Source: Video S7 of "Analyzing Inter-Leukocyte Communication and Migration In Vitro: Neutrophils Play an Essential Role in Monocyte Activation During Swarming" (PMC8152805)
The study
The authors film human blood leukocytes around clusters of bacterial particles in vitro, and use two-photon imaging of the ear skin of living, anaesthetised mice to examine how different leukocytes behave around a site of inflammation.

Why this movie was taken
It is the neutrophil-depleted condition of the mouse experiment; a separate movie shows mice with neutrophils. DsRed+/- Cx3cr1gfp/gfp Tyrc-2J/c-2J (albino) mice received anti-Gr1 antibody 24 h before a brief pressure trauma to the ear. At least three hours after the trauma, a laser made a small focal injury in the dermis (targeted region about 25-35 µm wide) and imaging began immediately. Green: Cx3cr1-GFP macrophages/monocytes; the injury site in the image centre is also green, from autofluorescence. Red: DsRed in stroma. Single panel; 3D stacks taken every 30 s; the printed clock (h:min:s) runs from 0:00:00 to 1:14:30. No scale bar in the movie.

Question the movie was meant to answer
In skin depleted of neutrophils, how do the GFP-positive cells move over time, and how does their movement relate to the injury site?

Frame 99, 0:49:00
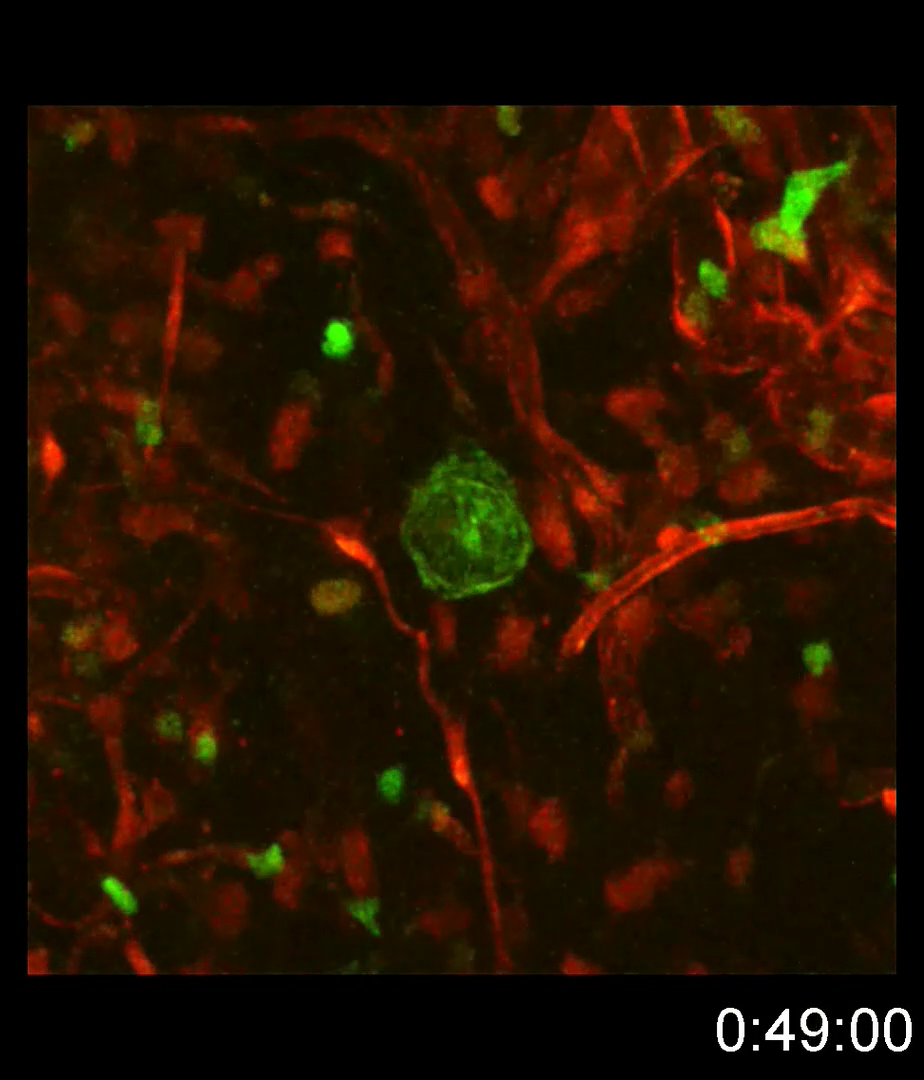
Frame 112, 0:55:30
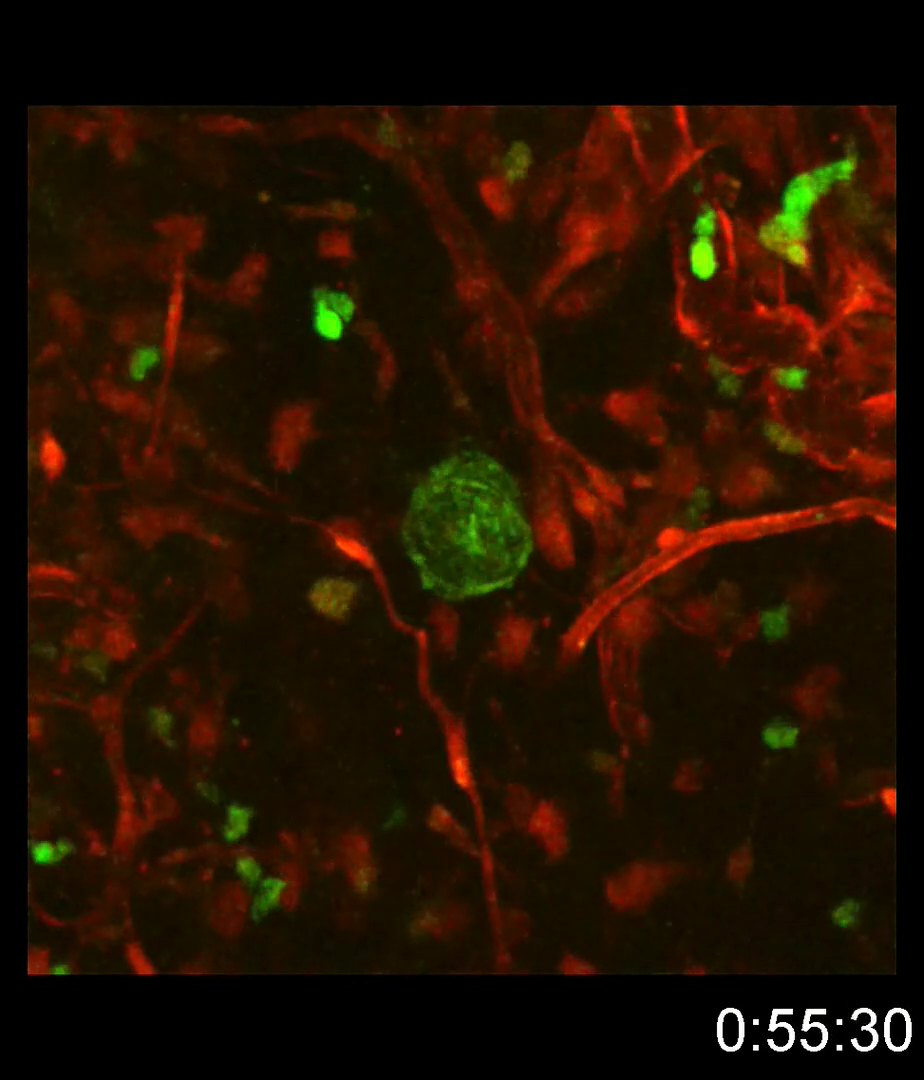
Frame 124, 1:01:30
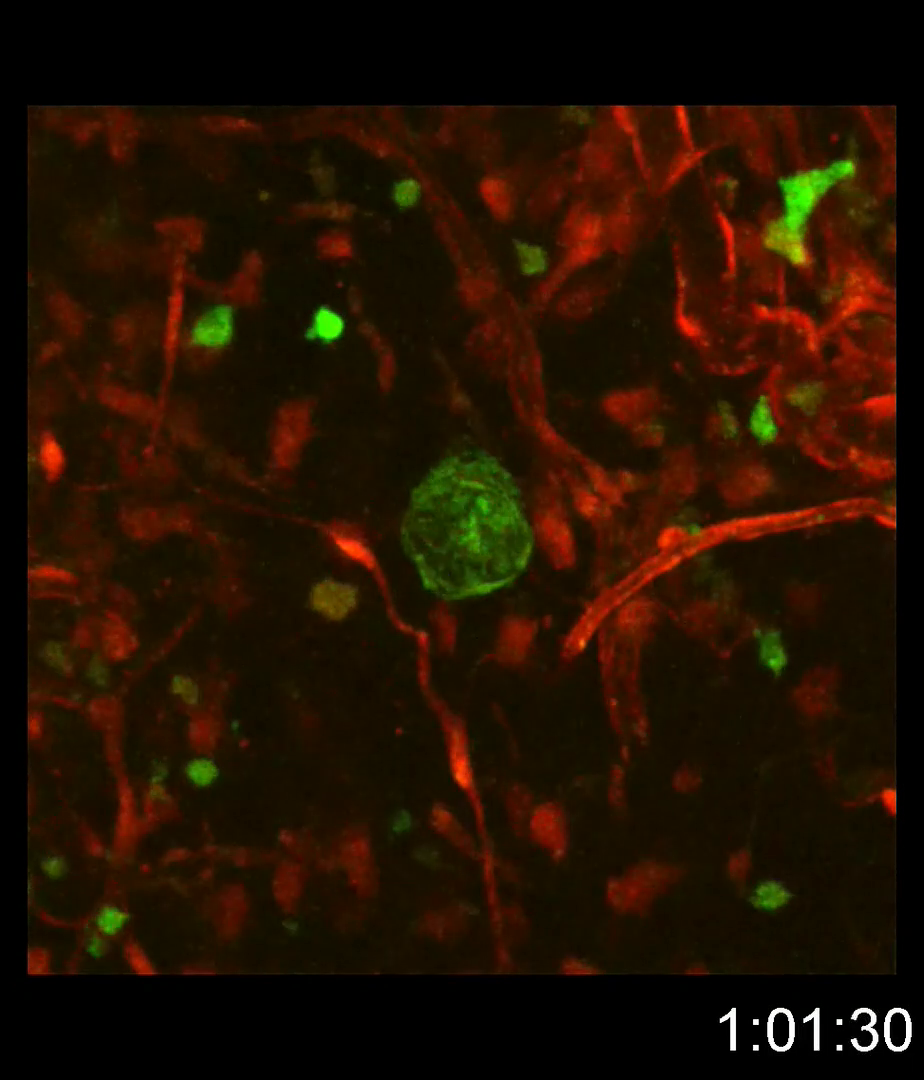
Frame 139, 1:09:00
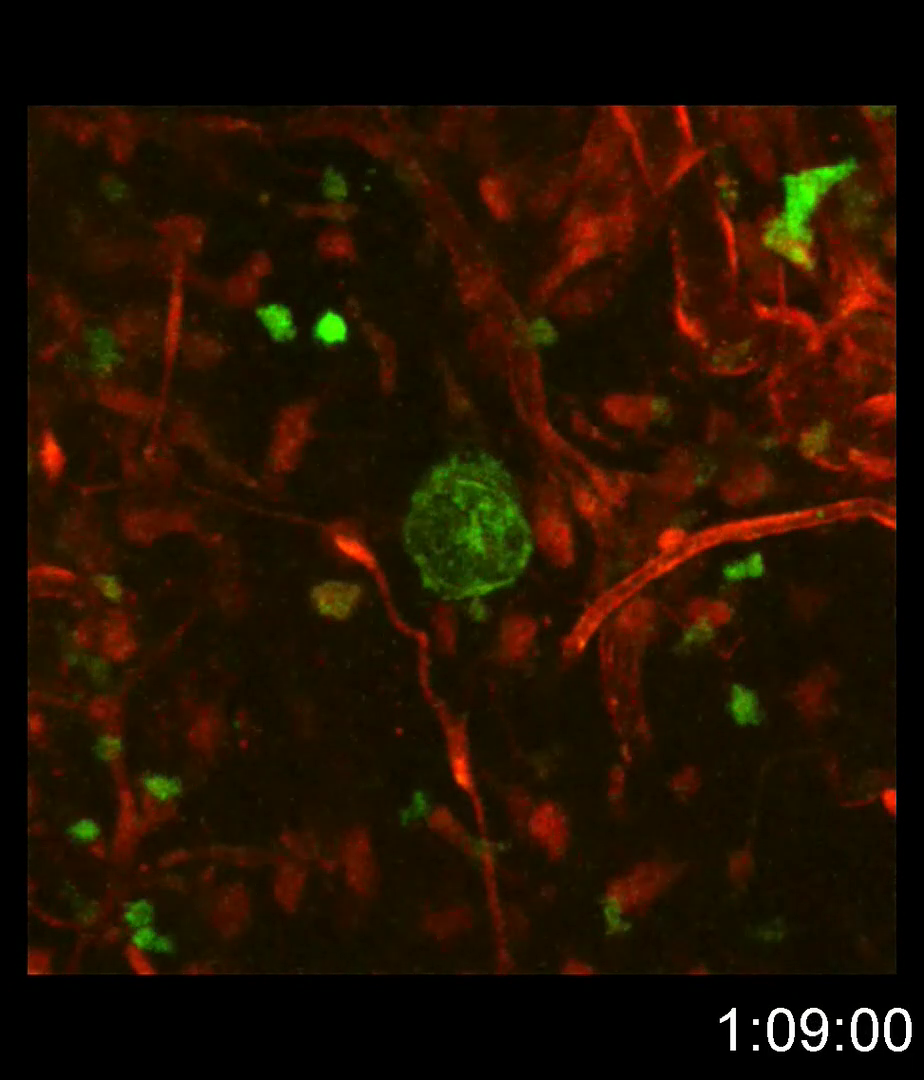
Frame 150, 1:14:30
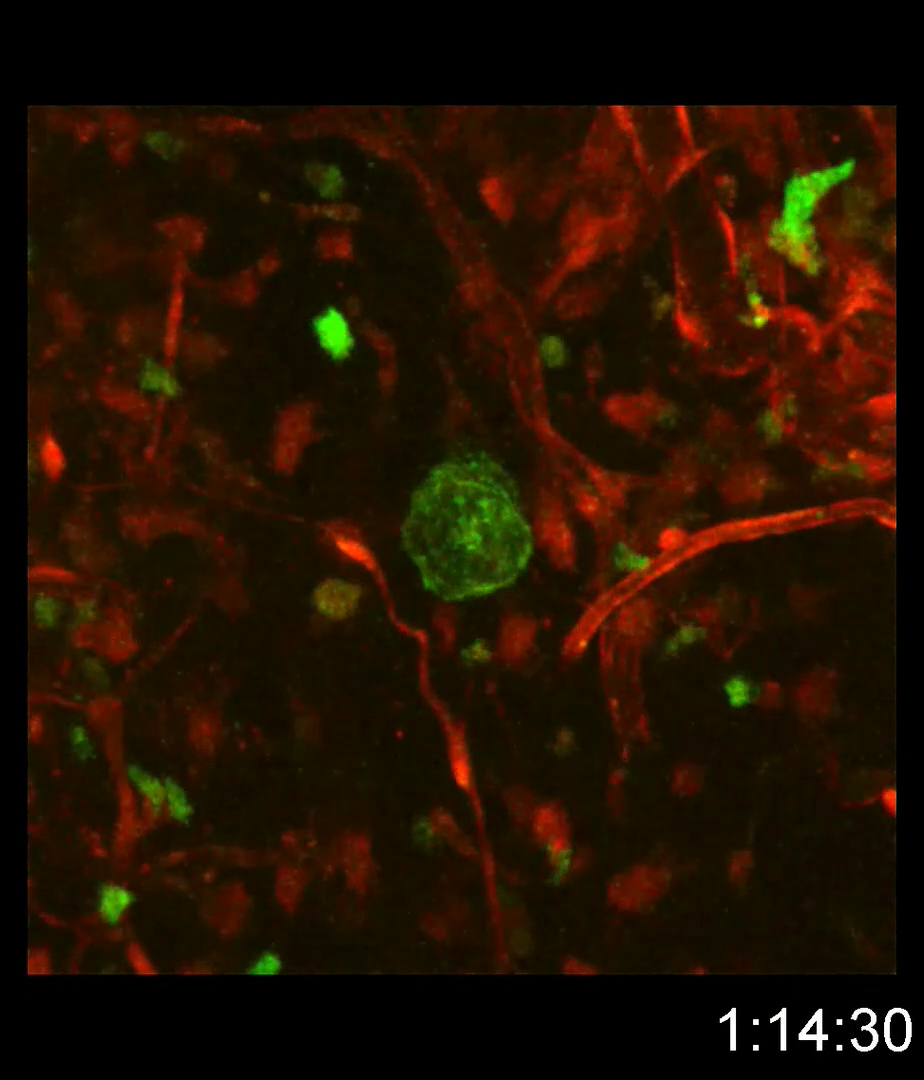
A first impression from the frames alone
Possible filmed route of one cell from a blood channel into the tissue. Bright bodies flash at the top of the channel at 0:41:30. A GFP cell is then present at the channel top (frames 86-90) and crawls down the same curve (frames 94-111). It leaves the curve around frames 115-124 as a wedge, crosses the vessel line near frame 132, reverses, and ends less than a lesion width from the wound. Seen: a nearly continuous path and a switch from following the curve to free crawling. Inferred: arrest, luminal crawling, exit and interstitial search. If true, monocytes can still leave blood with neutrophils depleted, so the missing step would be guidance or retention at the wound. Identity between frames 84 and 90, and a position inside a lumen, are not shown.

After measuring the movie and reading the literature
Cell seems to exit blood; entered from outside
One green immune cell that seems to crawl down a blood vessel and step out into the skin was already crawling beside the visible flow path before it reached it, so this flat film does not show a cell leaving the blood.

The test that would settle this, depth against a dye-filled vessel, cannot be run on a flat projection. What can be tested counts against the first reader's story, for one tracked cell in one movie.

The first reader proposed that a GFP cell arrested in a blood channel, crawled along it, left it and searched the tissue near the wound. The path is real; the start is not as described.

The channel carries flow. In 25 of 150 frames, bright round bodies appear for one frame and trace the curve between two red wall lines. Bodies from different frames usually lie within 10-20 px of each other.

The tracked cell is not the flash at 0:41:30: frame 84 shows both. In 11 of 11 frames from 79 to 89 it sits 43-60 px from any flow point, in a dark gap outside the right wall. At frames 90-93 it slides over that wall line. The gap itself shows no flow bodies at the two stricter thresholds, against 11-15 in the channel. The cell then follows the curve, pauses 3.5 min at a wall junction, touches another cell and leaves downward. It ends about 28 um from the wound edge. Identity through the contact is likely, since both cells keep their brightness, but they are fused for five frames.

Two neighbours show how little a crossing means in projection. A dim companion starts outside the left wall, slides over it, follows the curve and ends outside. A third cell moves over the right-hand vessel as the tracked cell leaves. I infer a motile dermal cell using a vessel's outer surface as a track, or simply passing above or below it.

Several results go against me. The cell first appears at the top edge in frame 76, together with a train of flow bodies, and its source is out of view. The known lumen shows only two or three flow bodies near the top, and red level does not separate lumen from gap there. Exit from blood therefore stays possible at about 10%.

That monocytes still leave blood without neutrophils does not follow. The paper calls these GFP cells distinct from blood-recruited inflammatory monocytes and reports non-directional motility. Its Fig 4D appears to plot this path in fragments, without vessels; that match is by eye. Luminal crawling of Cx3cr1-GFP monocytes is known. What is left is ordinary migration near a vessel and a warning about reading vessel exit from projections. Video 6 could not test it.

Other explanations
(a) Arrest from flow, luminal crawling, exit (first reader): about 10%. For: it appears in the same frame (76) as a flow train, follows the curve, pauses and leaves. Against: it is not the 0:41:30 flash and it comes from a gap with no clear flow bodies. An unmarked branch near the top edge is not excluded.

(b) Entry into the vessel at 90-93, luminal crawling, exit at 117-123: about 5%. For: fits the 2D path. Against: fast crossing; the companion does the same on the opposite side; no depth.

(c) Identity swap at 118-122, so the final tissue cell is another cell: about 10%. For: fused for 5 frames; the published tracks seem to break there. Against: brightness is preserved. A swap would also break the claimed route.

(d) Noise, drift or splice: excluded by the persistent body and small drift.

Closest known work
Nearest: PMC8152805 (source, opened by passage): same movie and apparently the same track. Left as new after it: only a description of one track relative to a vessel, with no new biology.

PMC5742122 (opened by passage): review of patrolling Cx3cr1+ monocytes, including ear dermis venules; they crawl on the endothelium at about 12 um/min in microvessels and predominantly remain in vessels. Same: GFP cells following a vessel. Differs: this cell is first seen outside the flow path and is slower (4-8 um/min); speed does not decide.

PMC5332504 (opened by passage): intraluminal crawling of CX3CR1-GFP cells in spinal cord vessels.

PMC7662115 (abstract only): CX3CR1-GFP monocyte extravasation in cremaster muscle.

PMC5946803 (abstract only): motile macrophages becoming perivascular in tumours.

Two searches for the authors' earlier swarming and cloaking papers returned only citations of them.

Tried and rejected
Linking the 0:41:30 flash to the cell: rejected, both present in frame 84. Red level as a marker of lumen: not discriminating at the top. Red-channel view for wall deformation at the crossings: no clear gap or bulge, and red is disturbed under bright green. Speed as a test of luminal position: not discriminating. Flash detection in Video 6: not specific. First script failed on a missing module.

